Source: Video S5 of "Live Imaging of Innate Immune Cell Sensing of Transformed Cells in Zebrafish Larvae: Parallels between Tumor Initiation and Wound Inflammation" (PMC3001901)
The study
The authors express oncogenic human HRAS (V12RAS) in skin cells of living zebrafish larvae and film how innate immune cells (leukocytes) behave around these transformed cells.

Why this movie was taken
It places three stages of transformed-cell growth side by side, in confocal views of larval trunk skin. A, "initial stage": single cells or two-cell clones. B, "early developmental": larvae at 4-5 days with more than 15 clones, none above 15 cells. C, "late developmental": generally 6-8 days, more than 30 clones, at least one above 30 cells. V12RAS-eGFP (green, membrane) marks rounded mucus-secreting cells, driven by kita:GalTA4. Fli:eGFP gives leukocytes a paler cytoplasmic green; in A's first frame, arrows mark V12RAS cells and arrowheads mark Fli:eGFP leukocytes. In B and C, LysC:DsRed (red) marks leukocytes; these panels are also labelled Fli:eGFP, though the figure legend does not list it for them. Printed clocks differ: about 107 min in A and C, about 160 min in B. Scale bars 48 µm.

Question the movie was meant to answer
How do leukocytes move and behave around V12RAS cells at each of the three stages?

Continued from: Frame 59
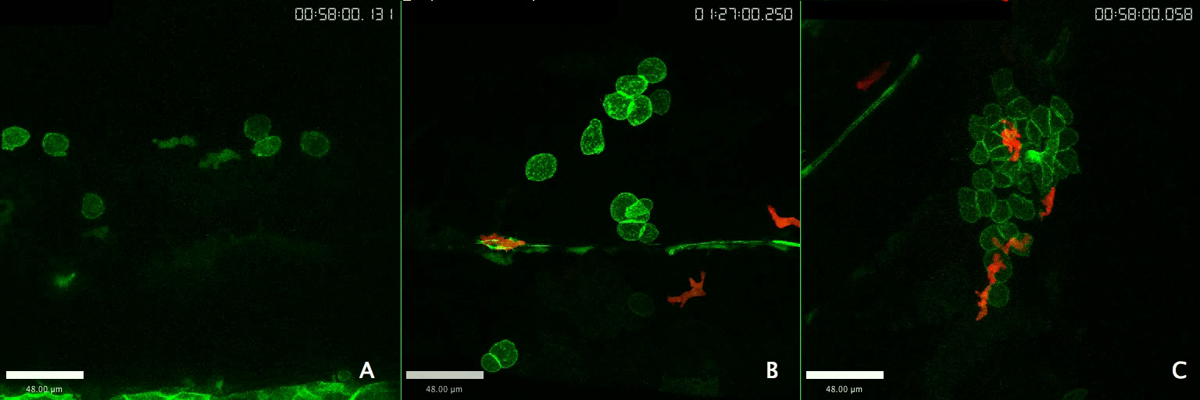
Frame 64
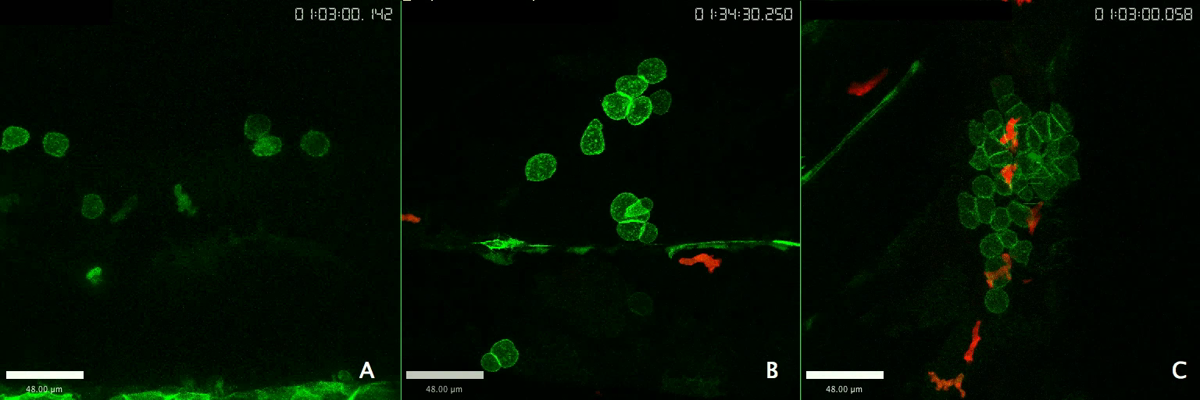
Leukocytes repeat brief inspection of V12RAS cells, and arrival at a clone does not commit them to stay. At the early stage, a LysC:DsRed newcomer sweeps along the Fli-positive strand, its front advancing about 75 µm in 3 min until it overlaps the clone's lowest small V12RAS cell. It compacts there, then turns back beneath the strand within another 3 min. Another leukocyte briefly overlaps a dim isolated V12RAS cell, then leaves. Both V12RAS outlines persist, so inspection again fits better than engulfment; the strand may speed the approach.

At the late stage, the two leukocytes that appeared to climb from below crawl back out in single file, the leader reaching roughly 50 µm beyond the lowest V12RAS cell. Four remain as the upper cluster separates, so leukocyte-to-leukocyte signalling did not hold these arrivals.

At the initial stage, two Fli:eGFP leukocytes meet and part: one reaches the touching pair and probably overlaps it, while the other moves away.

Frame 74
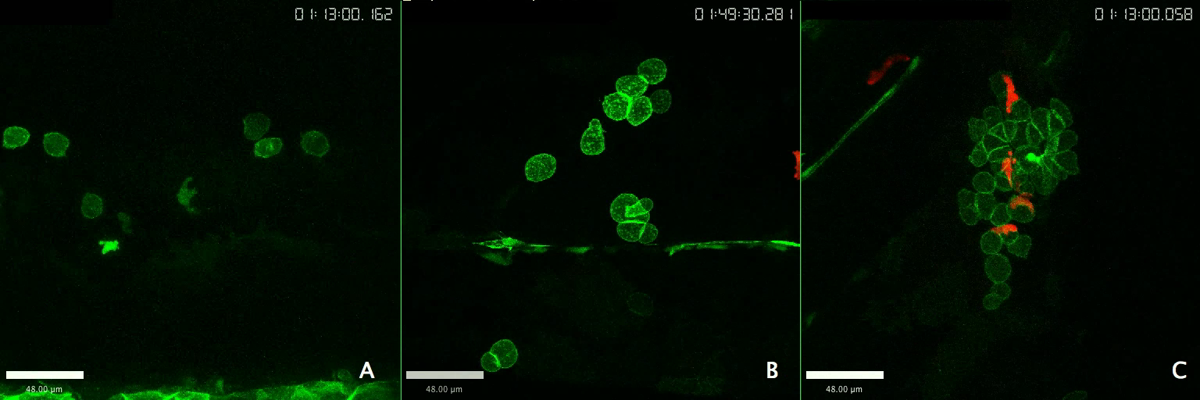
A V12RAS cell divides at the late stage, so the mass grows while leukocytes move over it. The lowest cell, round until now, lengthens as a LysC:DsRed leukocyte crawls past its side at about 67 min. A new membrane crosses it by 70 min, leaving two joined, smaller cells whose combined area matches the original. Division fits this better than sliding apart; since leukocytes had overlapped the cell minutes before, they did not kill it, but nothing shows that they triggered the split.

Leukocytes turn over yet number four at the end. The upper pair stays close, then one crawls about 25 µm upward; the side resident disappears; one that had left below returns; and the lower resident moves up and curves around a V12RAS cell whose outline persists. The bright eGFP body in the mass keeps its place.

At the early stage, leukocytes leave without touching clones. The teardrop-shaped V12RAS cell pinches again below its knob with no leukocyte nearby, and briefly bears a hair-thin process about 10 µm long.

At the initial stage, a Fli:eGFP leukocyte passes from the touching pair to the neighbouring single cell and vanishes, leaving all three intact: another brief inspection.

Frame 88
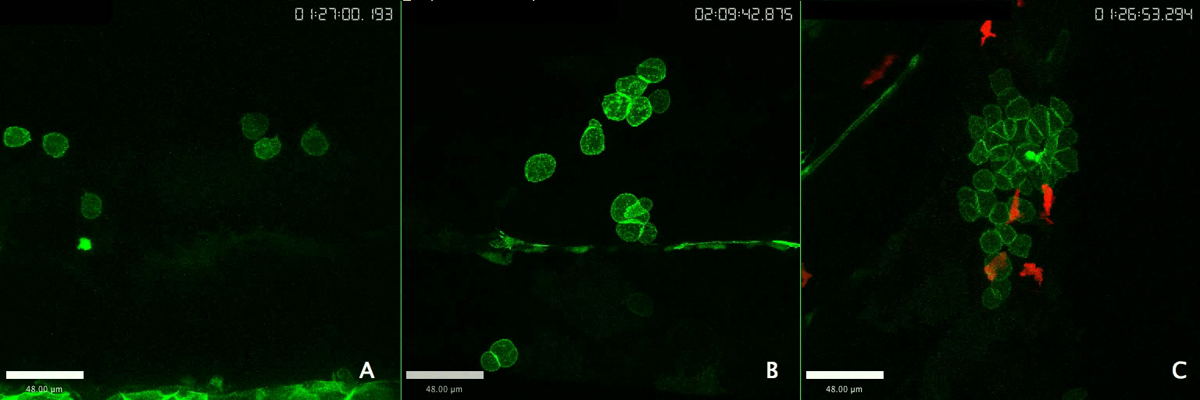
Leukocytes are leaving the late-stage mass faster than others replace them, so holding four there was temporary. The uppermost LysC:DsRed leukocyte crawls out past the top within 5 min, and the lower one uncurls from its V12RAS cell, leaves that outline intact, and ends up just outside. One resident stretches to the edge of the very bright eGFP body, lies beside it for several minutes, then is gone from there. The body persists unchanged, so engulfment is not seen, and one visit cannot show attraction. The two daughters of the divided V12RAS cell stay joined and the membrane between them brightens, as at a maturing contact. Two leukocytes remain over the mass, one now on its lowest cells, with another at its outer margin; identities are uncertain.

At the early stage, a leukocyte crosses about 55 µm in under 4 min without touching a clone. The teardrop cell's knob softens and tightens again but is not shed, favouring a bleb-like bulge over a fragment.

At the initial stage, a bright Fli:eGFP leukocyte settles about 10 µm below a single V12RAS cell, compacts and stays for about 7 min, perhaps pausing or rounding up; fainter ones wander out of view.

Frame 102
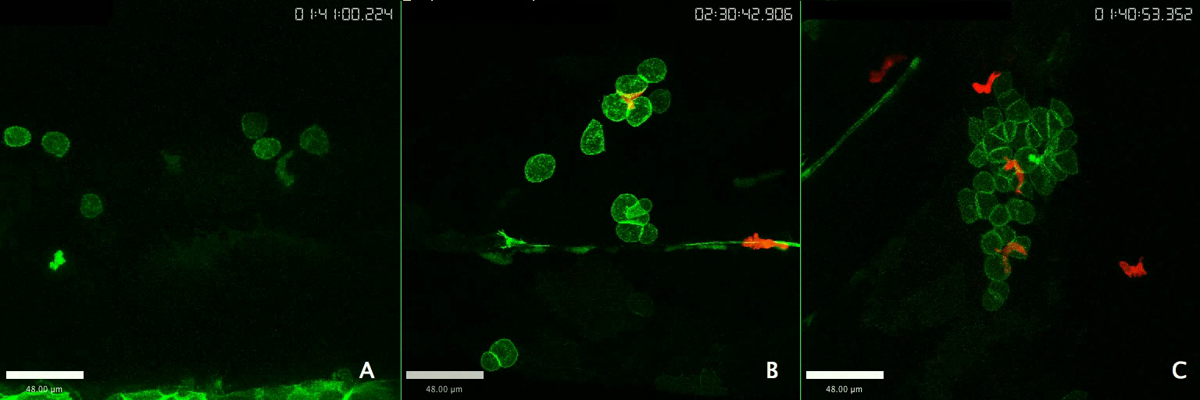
Leukocytes again inspect V12RAS cells and move on, and the early-stage upper clone now receives its first clear visitor. A LysC:DsRed leukocyte crosses this clone within about 3 min, crawls roughly 45 µm beyond its edge, then reverses and spreads branched arms over the junctions between V12RAS cells. Its return favours a local cue over chance, without proving one; every outline persists, so engulfment is not seen. A pale Fli:eGFP leukocyte without DsRed, probably a macrophage, surfaces against the lower clone's small cell and crawls away within minutes. Another leukocyte arrives along the Fli-positive strand.

At the late stage, the leukocyte at the mass's outer margin probably climbs onto the very bright eGFP body for about 2 min, drops back and dwindles from view. A resident crawls up beside the body and stays near it. The body is not cleared. One outside leaves by about 60 µm, and one from above reaches the topmost V12RAS cell: exchange continues.

At the initial stage, the compact Fli:eGFP leukocyte regains lobes and crawls about 20 µm away, so it was pausing. A faint one overlaps the single cell beside the touching pair for a few minutes, then slides below it, another brief inspection.

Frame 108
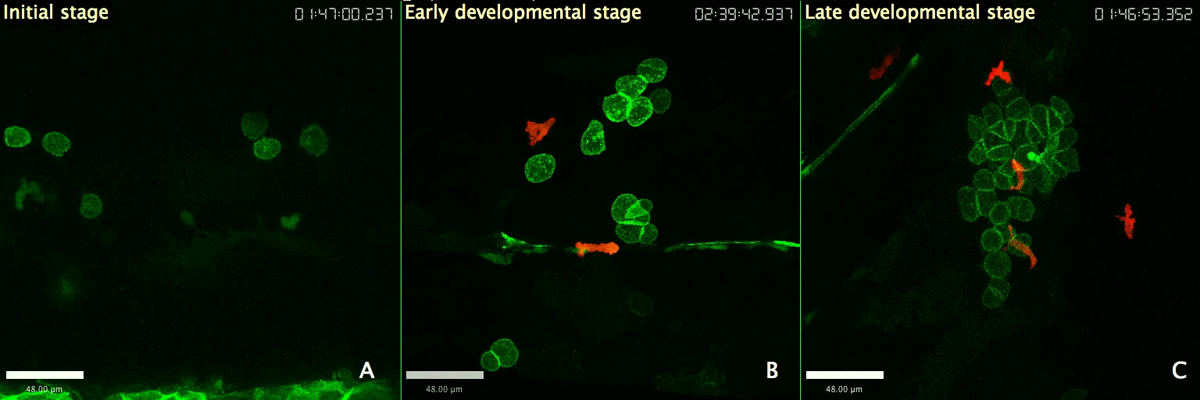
Leukocytes now visit several V12RAS cells in one journey. At the early stage, the LysC:DsRed leukocyte crawls from the clone's junctions onto its topmost cell, spreads into a ring, doubles back across the clone, brushes the teardrop cell and stops just short of the isolated cell, all within 9 min. Every outline persists, and the ring opens again, so this looks like serial probing rather than engulfment. Another glides about 100 µm along the Fli-positive strand, grazes the lower clone without slowing and pauses only beyond it, so nearness does not guarantee a response.

At the late stage, two residents stay and reshape, one beneath the persistent bright eGFP body and one edging outward, while a third remains forked at the topmost cell. The two daughters of the divided V12RAS cell remain joined.

At the initial stage, the compact Fli:eGFP leukocyte fades, probably by moving deeper; others wander without evident contact.

Across the movie, brief contacts occur at every stage, while several leukocytes linger together only at the late-stage mass. That suggests larger clones hold leukocytes better, though one field per stage cannot prove it. No V12RAS cell is visibly cleared, and one divides.

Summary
V12RAS sends constant growth signals in mucus-secreting skin cells, while leukocytes crawl among them, probably by actin-driven protrusion and rear contraction. At the early stage, a LysC:DsRed leukocyte reached a clone within 3 min, left by 10:30, and returned at about 34 and 48 min. Others shuttled along the Fli-positive strand beneath it, and from about 137 to 160 min one probed the upper clone and neighbouring V12RAS cells. At the initial stage, a faint process may have touched a single V12RAS cell at 24-26 min; clear contact with the touching pair came at about 47-51 min, and other brief visits followed. At the late stage, several leukocytes stayed over the mass while reshaping, rising from three at 32 min to five at 35-38 min, holding near four at 63-73 min, then falling to two at 87 min and about three by the end. Cells were exchanged throughout. The lowest late-stage V12RAS cell divided at about 70 min. No V12RAS cell was lost and no engulfment was proven.

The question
The movie answers partly. Initial-stage leukocytes mostly wander, with sparse, brief visits (about 47-53, 62-68 and 97-100 min). Early-stage leukocytes make repeated visits lasting minutes, and some reverse back to a clone (3, 48, 69-94 and 150-160 min). Late-stage leukocytes accumulate: several remain together over the mass, crawling and meeting, while others come and go (0, 16, 35-38 and 63 min). In the study's eGFP-only control movie, sampled frames show at most one leukocyte at a time. Larger clones therefore seem to hold leukocytes longer, but a bigger target also gathers more chance overlaps. The film shows one field per stage, different markers in A, and projected depth, so it proves neither attraction nor contact. It cannot show whether leukocytes help or harm clones; in related work leukocyte-derived PGE2 supports V12RAS cells [PMC3398414].

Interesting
1. Early-stage leukocytes repeatedly glide along the Fli-positive strand (34, 69, 94 and 160 min). A vessel or its matrix may deliver them to nearby clones. I am confident of the association, less of guidance. Test: compare visits to clones near and far from vessels, or ablate the strand.

2. The lowest late-stage V12RAS cell lengthens at 67-69 min and splits into two joined cells by 70 min, soon after leukocytes crawled over and past it. Confidence in division is high, in any link to leukocytes low. Test: add a nuclear reporter and compare division rates with and without leukocytes.

3. The compact eGFP-positive body in the late-stage mass is there from the first frame to the last, so it is not a new cell collapse; its single-frame losses (63 and 99 min) are imaging lapses. The tube-like structure joined to it brightens by 16 min, dims from 35 min and is almost gone by 63 min. A vessel changing depth, a V12RAS cell or a DsRed-negative leukocyte are all possible, with low confidence. Test: separate V12RAS and Fli colours, add macrophage and caspase reporters, and image in depth.

